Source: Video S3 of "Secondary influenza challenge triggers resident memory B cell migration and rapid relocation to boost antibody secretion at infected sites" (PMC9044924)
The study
The authors use two-photon microscopy of living lung slices from reporter mice to follow BRM cells and plasma cells in influenza-immune mice, before and after a second exposure to virus.

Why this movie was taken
It shows the rechallenged condition. BAT mice (Blimp1-mVenus, AID-Cre, Rosa26-tdTomato) were infected intranasally with influenza, rechallenged intranasally 48 days later with the reporter virus GFP-S-Flu, and their lungs were explanted and imaged live 24 h after that. Red: BRM cells (tdTomato+ mVenus-). Yellow: plasma cells (tdTomato+ mVenus+). Green: infected cells (GFP). Blue: collagen (second harmonic signal). Coloured lines are time-mapped tracks of BRM cells; yellow arrows point to cells chosen by the authors. The movie opens with a title card; the caption lists two examples, with Z depths of 95 and 147 µm. The last frame is stamped 54 min; scale bar there 50 µm. Explants were generally recorded every 15-30 s.

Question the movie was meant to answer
How do individual BRM cells in the lung behave one day after rechallenge, how far does each travel, and does a given cell's behaviour stay the same over the recording?

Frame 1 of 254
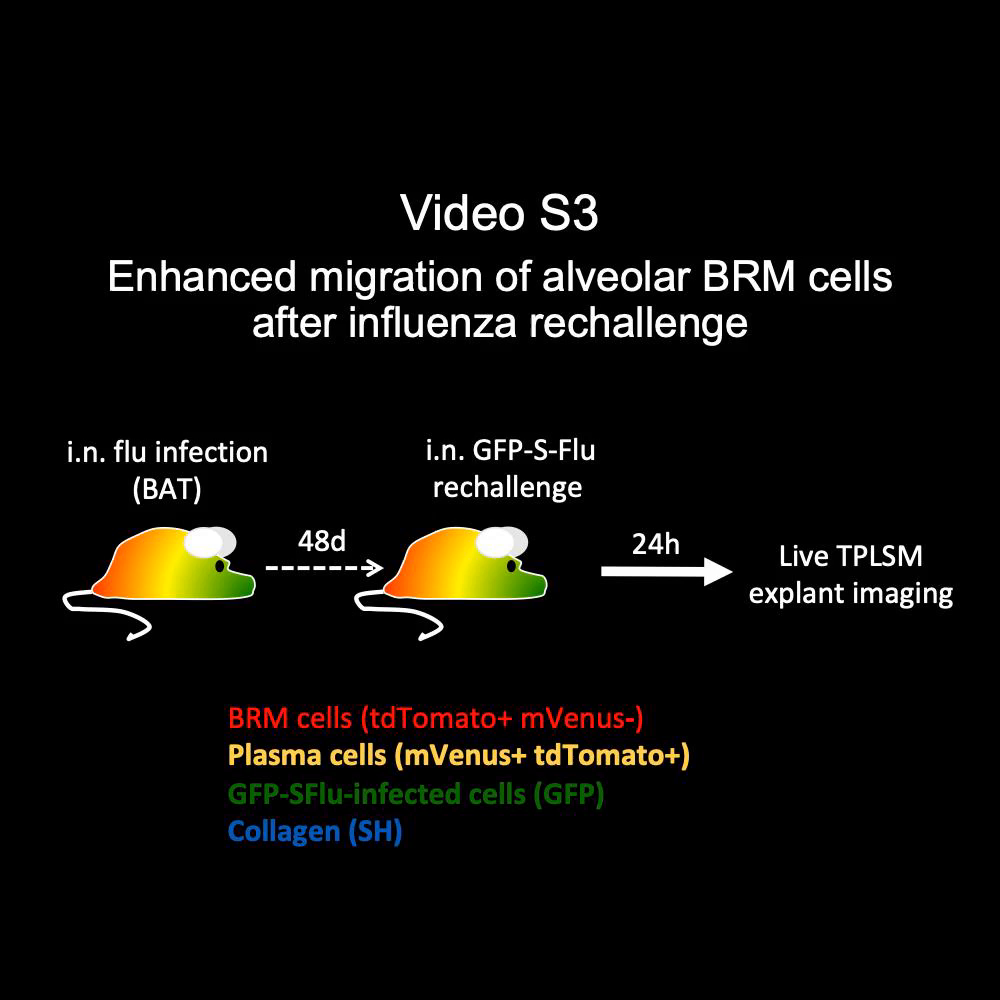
The system is influenza-experienced lung one day into a recall response, when memory B cells already in the tissue could act before any new germinal centre response could form. In BAT mice, AID-Cre switches on tdTomato in B cells that have expressed AID, the enzyme behind somatic hypermutation and class switching, and their descendants keep the label. Blimp1-mVenus separates the antibody-secreting plasma cells from the BRM cells, which have tdTomato alone. BRM cells carry B cell receptors but secrete little antibody; from other work, antigen re-encounter can drive them to become plasma cells. They probably crawl within or along thin alveolar walls, whose collagen gives the second harmonic signal, although some could reach into the airspace.

The rechallenge virus marks the cells it infects with GFP. S-FLU viruses are limited to one replication cycle (PMC5985365), so GFP should mark cells infected by the inoculum rather than spreading infection. In related work, BRM cells gather in infected foci through a CXCR3-dependent step driven by interferon-induced chemokines (PMC11044945); nothing in this movie reports such signals.

This frame is the title card, showing 48 days between infection and rechallenge and 24 h before explant; no cell is visible yet. Its "enhanced migration" is the authors' comparison with unchallenged lung, which this movie alone cannot test. It can test whether individual BRM cells roam, linger, or switch between the two.

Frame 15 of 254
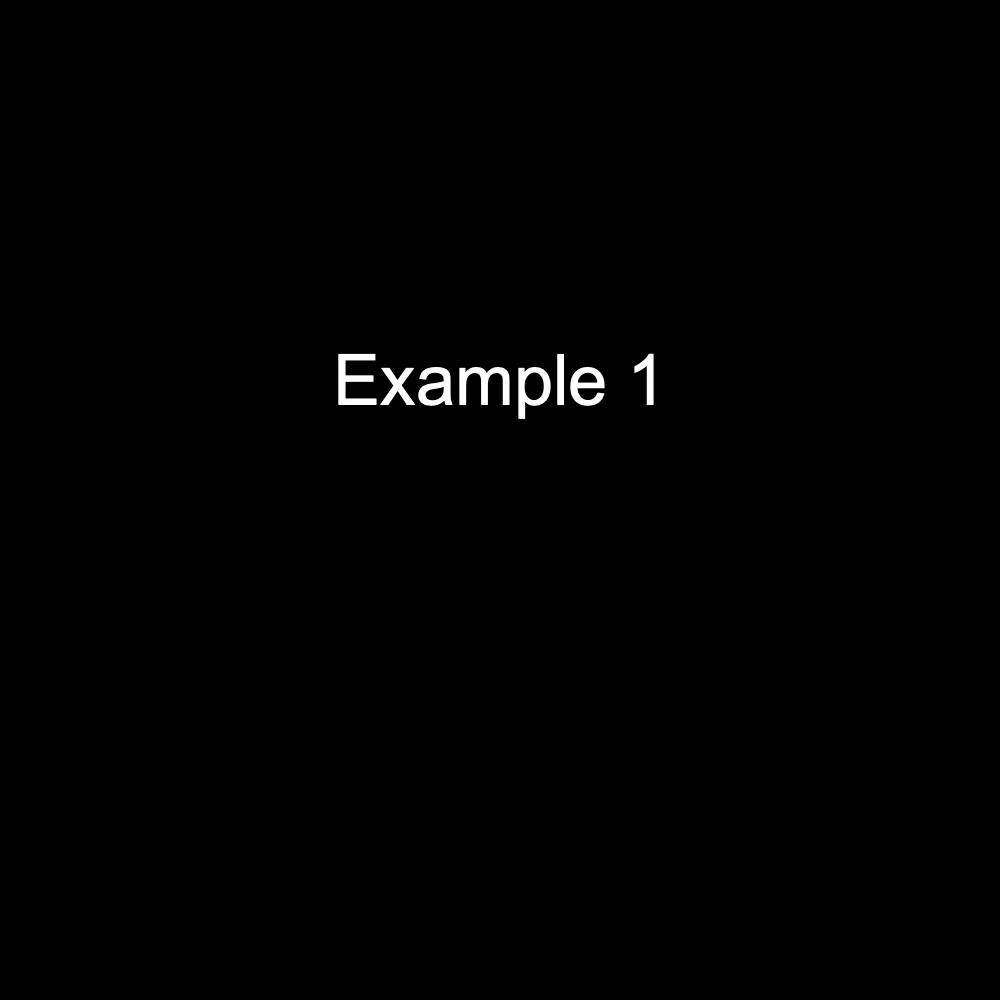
No BRM cell, plasma cell or infected cell is visible yet: this frame is only the card introducing the first of two examples, so no tissue time has passed and nothing about cell behaviour can be read from it.

The two-example layout does matter for what follows. The caption lists Z depths of 95 and 147 µm, presumably one for each example. These are probably the thicknesses of the imaged volumes, since related work describes image stacks of Z = 80-150 µm (PMC11044945), although distance below the cut face is not excluded. If so, each view flattens tissue thicker than a mouse alveolus, which is tens of micrometres across: BRM cells that seem to touch each other or an infected cell may lie at different depths, and crawling in depth is hidden. Each example samples a small neighbourhood, and BRM cells there may differ in how close they are to infected cells, so agreement between the two would suggest a shared state, while disagreement could reflect local cues. The authors chose both, so neither gives the frequency of any behaviour in the lung.

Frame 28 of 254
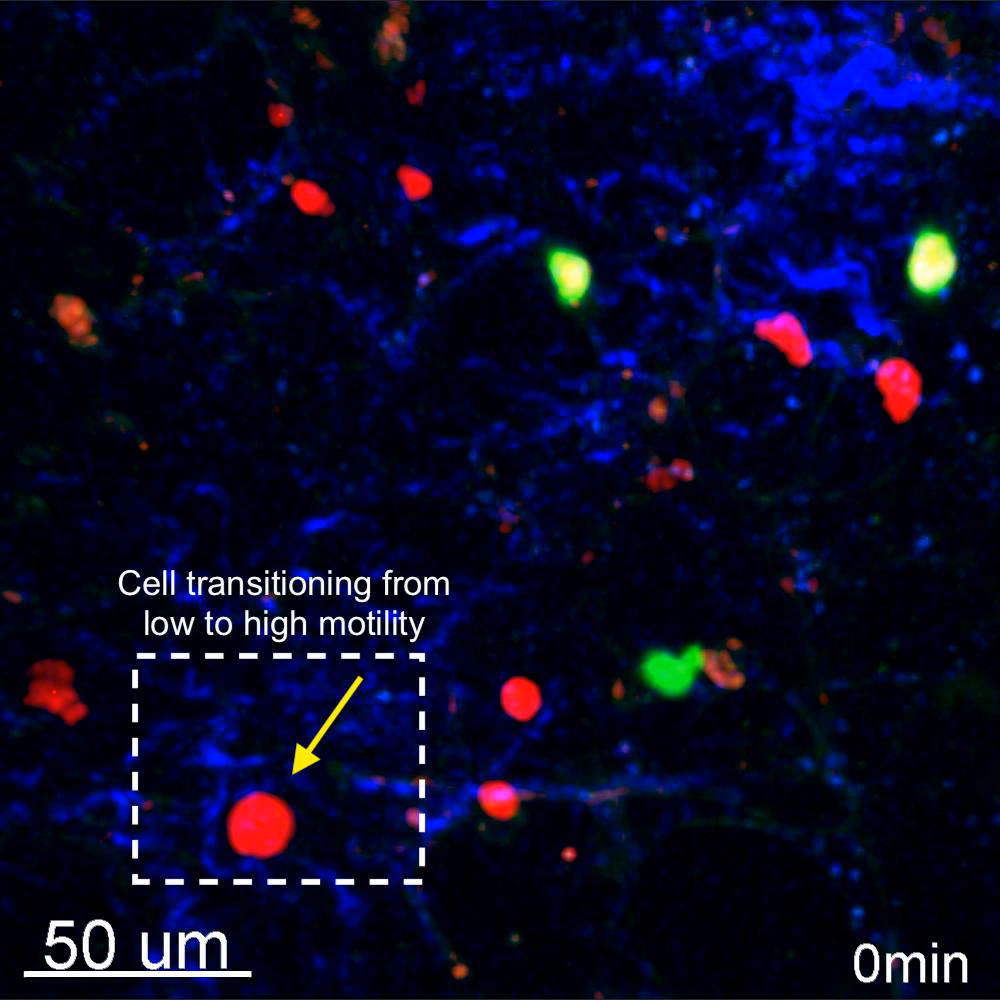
At the start of this example, BRM cells are scattered singly through the collagen-laced tissue rather than packed around the one clearly GFP-only, presumably infected cell. The nearest BRM cell lies roughly 30 µm from it, and the arrowed cell nearly 100 µm.

BRM cell shapes already differ. Two beside the thicker collagen are elongated or indented, as crawling lymphocytes often are, while the arrowed cell is smooth and round with no obvious leading edge. That fits the low-motility start the authors label, though one time point cannot show movement. At about 14 µm across, it is larger than most of its neighbours, so it may be an activated blast, but rounding before division is also possible.

Two cells combine tdTomato with mVenus, the plasma cell signature, though GFP in an infected tdTomato cell could look similar. Dimmer, granular bodies are probably autofluorescent macrophages or debris.

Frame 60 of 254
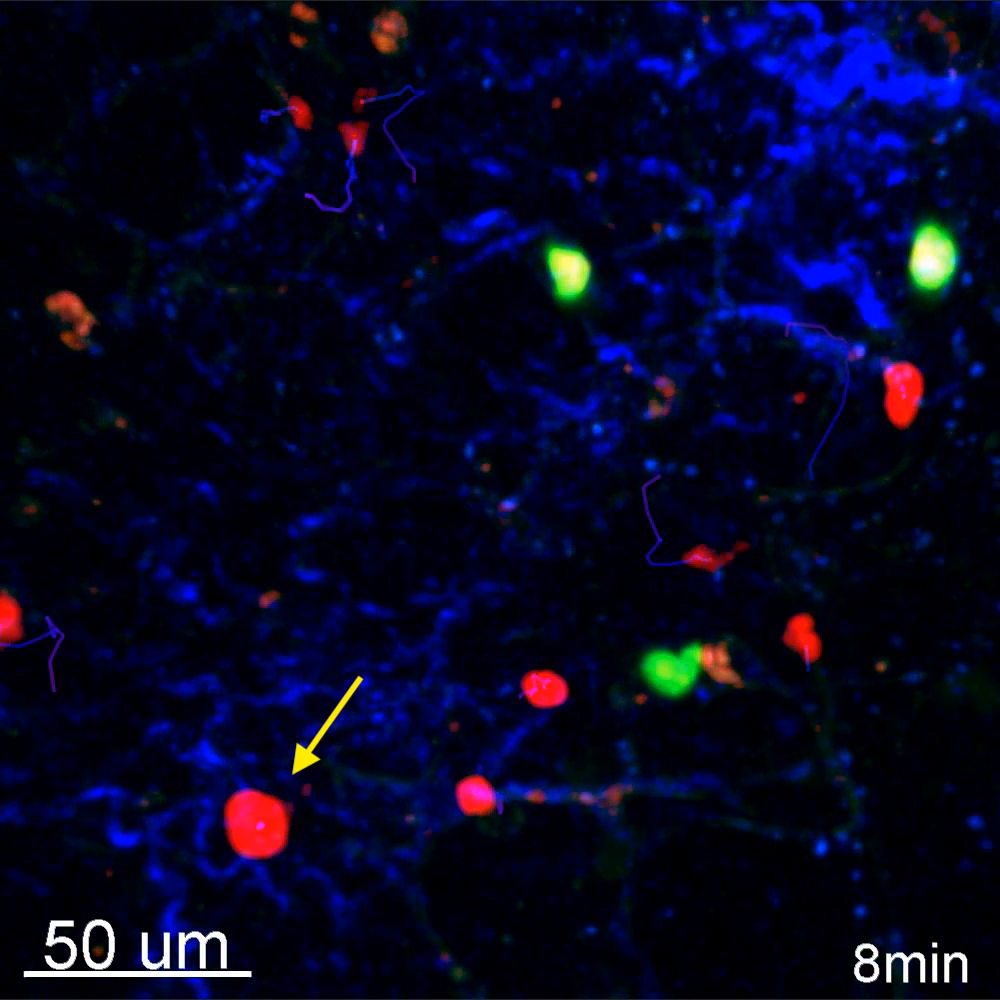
Over these 8 minutes the BRM cells split into roaming and lingering behaviours within the same tissue. One cell slides along thick collagen and past its neighbour, turns away, elongates and leaves the imaged volume after a path of about 45 µm in 6 min (7-8 µm/min); its equally elongated neighbour stays put, so shape alone was a poor guide to motility. A lobed cell that crawls about 35 µm with sharp turns, and another that leaves the field, are tracked as BRM cells, so my earlier macrophage-or-debris reading does not fit all the dim, irregular bodies.

Such repeated reshaping and turning suggests actin-driven amoeboid crawling, probably constrained by septa. Paths diverge rather than converge on the GFP-positive cell, even though another BRM cell enters the imaged volume within about 30 µm of it, so directed attraction is not evident.

The arrowed cell remains round and nearly stationary, undivided and still in its low-motility phase. Both putative plasma cells also hold position.

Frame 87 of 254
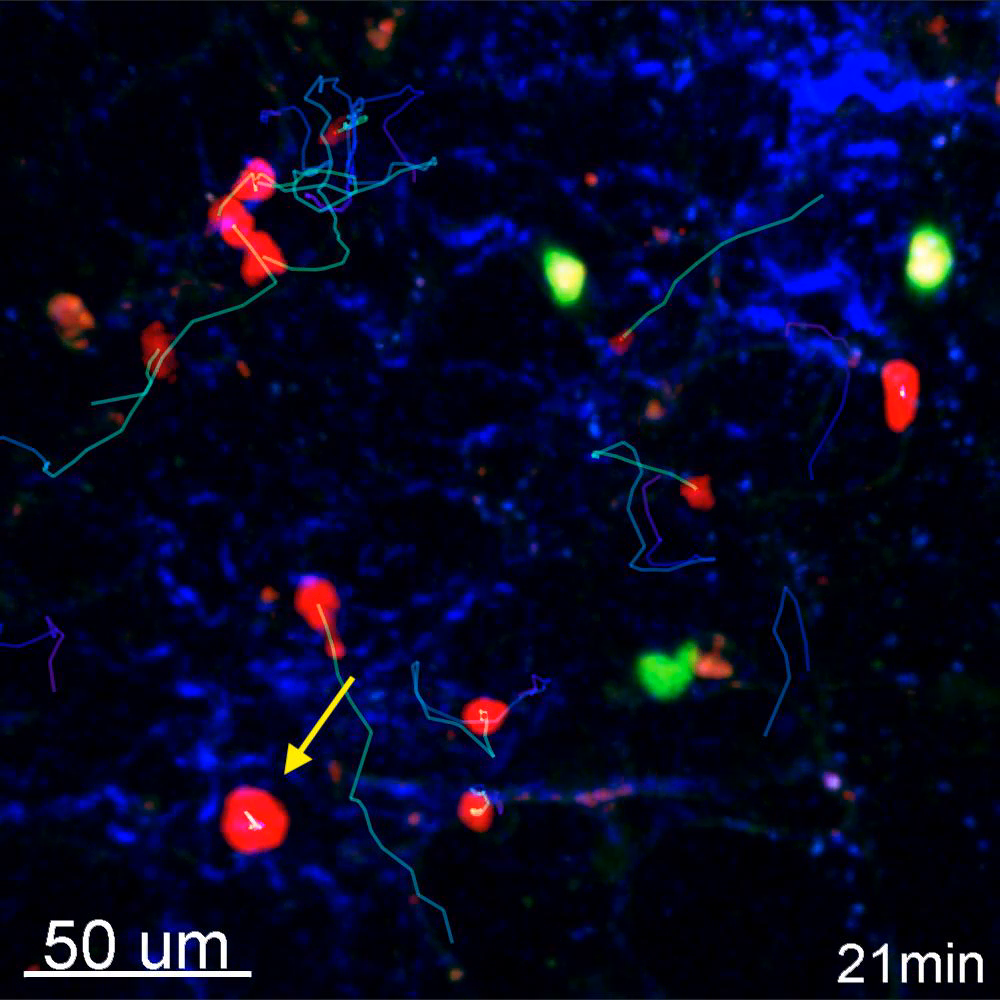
BRM cells now show that a single cell can switch migratory state within minutes. A round cell between the arrowed cell and the GFP-positive cell stretches out, crawls about 35 µm, reverses, then rounds up near its turning path and lingers. Stopping is therefore probably reversible, not a fixed cell type.

Other cells move faster than the earlier 7-8 µm/min. One enters the imaged volume and travels about 80 µm in roughly 7 minutes, ending with a broad front and a narrow tail, like the uropod of other crawling lymphocytes. A second reaches roughly 20-25 µm/min as it joins cells that have been looping within one small area; three now touch, at least in projection, and another follows much the same route. This revises the purely divergent picture: cells gather locally, but away from visible GFP, so a shared septal path or unseen chemokine or antigen is possible.

The arrowed cell bulges briefly without relocating; the putative plasma cells remain anchored.

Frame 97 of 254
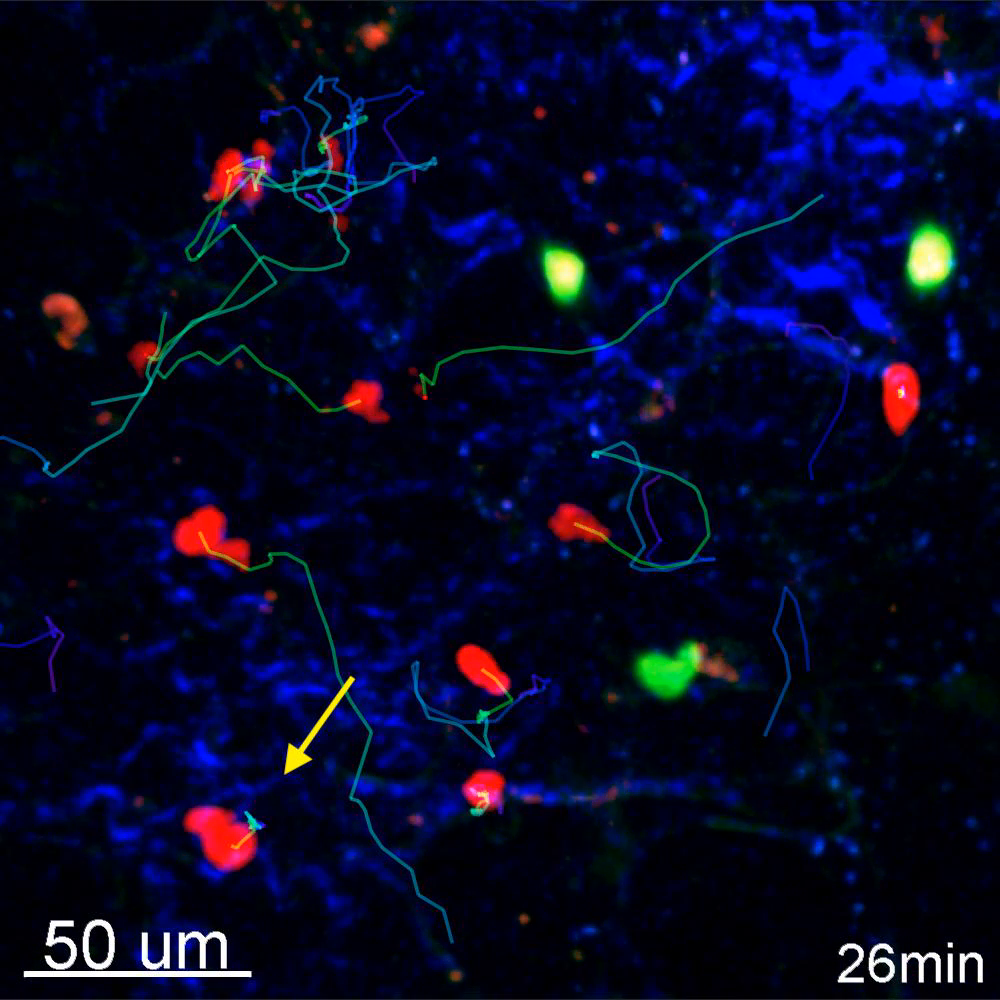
The arrowed BRM cell now leaves its arrest. It stays round until about 24 min, then loses its symmetry, pushes out a lobe and shifts roughly 8 µm by 26 min. Front-rear polarity is probably forming, with actin pushing one side out and myosin contracting the rest. Purposeful displacement weakens the pre-division reading, though the two unequal lobes do not strictly exclude it.

The paused cell nearer the infected cell also restarts, elongating and crawling about 15 µm within 1-2 minutes, which supports reversible stopping. Two restarts so close in time could reflect a shared cue or chance.

The three touching cells string out along their common route within 2 minutes and one leaves, but at least two cells remain at or near the site throughout, and more are back there by 26 min. The gathering therefore turns over its members without dissolving. Another BRM cell curves past the GFP-positive cell at about 25 µm without turning in, again arguing against strong attraction. The putative plasma cells stay anchored.

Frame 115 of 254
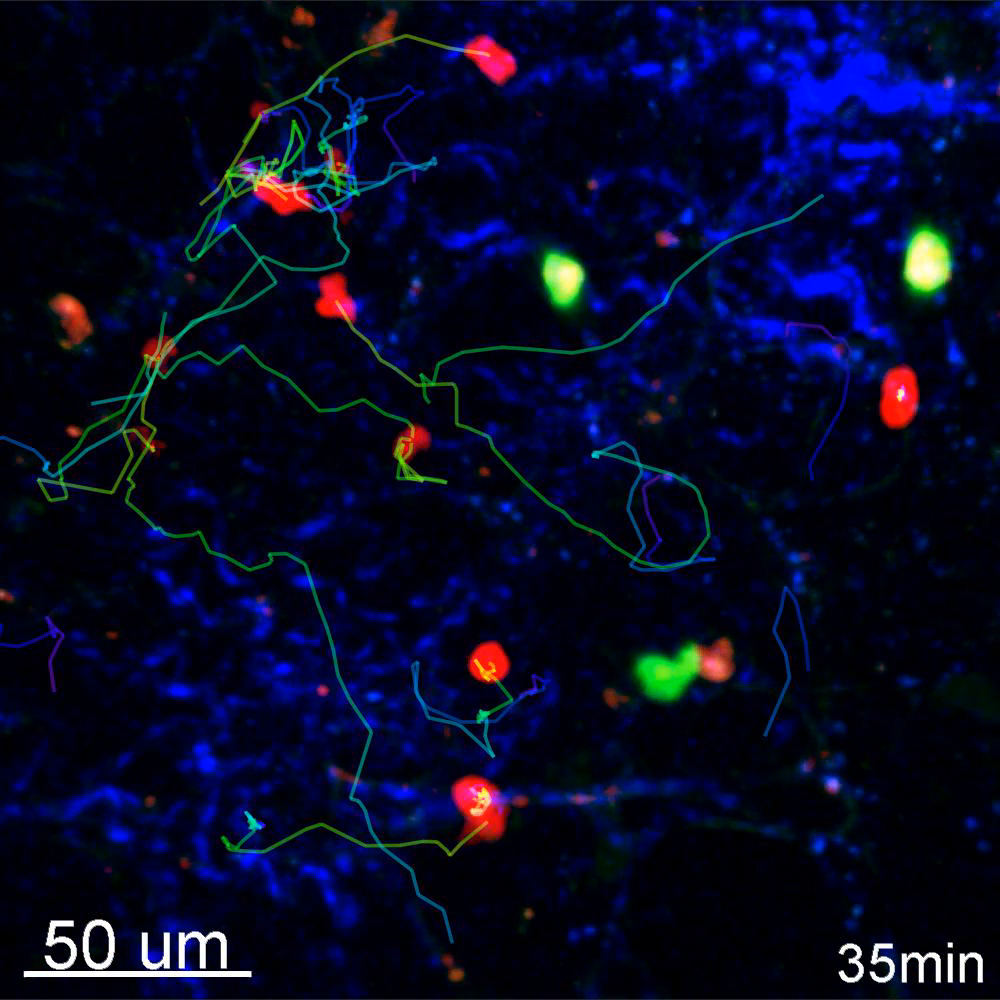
The arrowed BRM cell switches fully from arrest to migration. It rounds up again around 28 min, so its first lobe was a false start, then sets off after 29 min and covers about 60 µm by 35 min, roughly 10 µm/min. It travels as one cell with a trailing tail, which argues against the division I had left open. Probably one stable actin-rich front replaced competing protrusions.

The run ends against, or in projection over, a stationary round BRM cell beside a collagen strand. It halves the distance to the infected cell, but one path cannot show attraction.

The recently restarted cell rounds up and stops again, so restarting need not commit a cell to roaming. Meanwhile the former looper runs about 80 µm, one cell retraces its route, and another leaves the milling group at roughly 15 µm/min. BRM cells thus change states out of step, favouring local or intrinsic control over a field-wide signal. The putative plasma cells remain anchored.

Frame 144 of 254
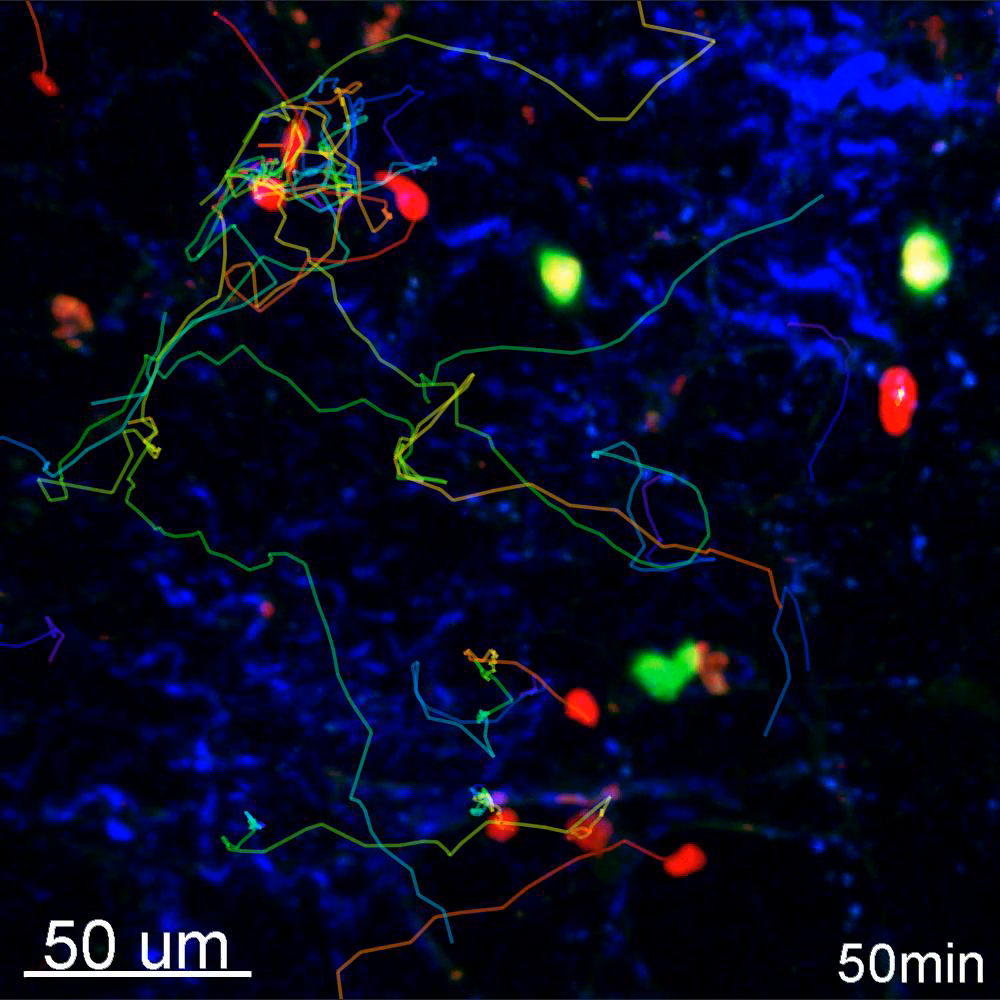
The arrowed BRM cell reverses its switch, so migration is a bout rather than a permanent commitment. Its contact with the round cell was only passing: by 38 min it is about 30 µm farther along the collagen strand, then it dims and lingers there to 50 min. A BRM cell that crawls in from the field edge covers about 80 µm at roughly 14 µm/min and overlaps it at 47-48 min, yet a dim cell stays in place as the brighter one moves on, so a close pass does not set it moving again. The dimming suggests it has shifted in depth, so some movement could be hidden and the pass may not be contact.

The cell paused near the infected cell holds until about 44 min, then moves nearly 30 µm and stops about 20 µm from it, without contact. Attraction is possible, but another restarted cell runs about 90 µm at 12-13 µm/min, passes the same infected cell and leaves the volume.

Cells keep returning to the gathering site: several crowd it at 40 min, and three remain nearby at 50 min despite departures. Membership turns over but the site persists, which suggests a local retention cue such as chemokine, antigen or stroma, or a junction of septal paths. The putative plasma cells and one elongated BRM cell never leave their positions, so motility nearby is not tissue drift.

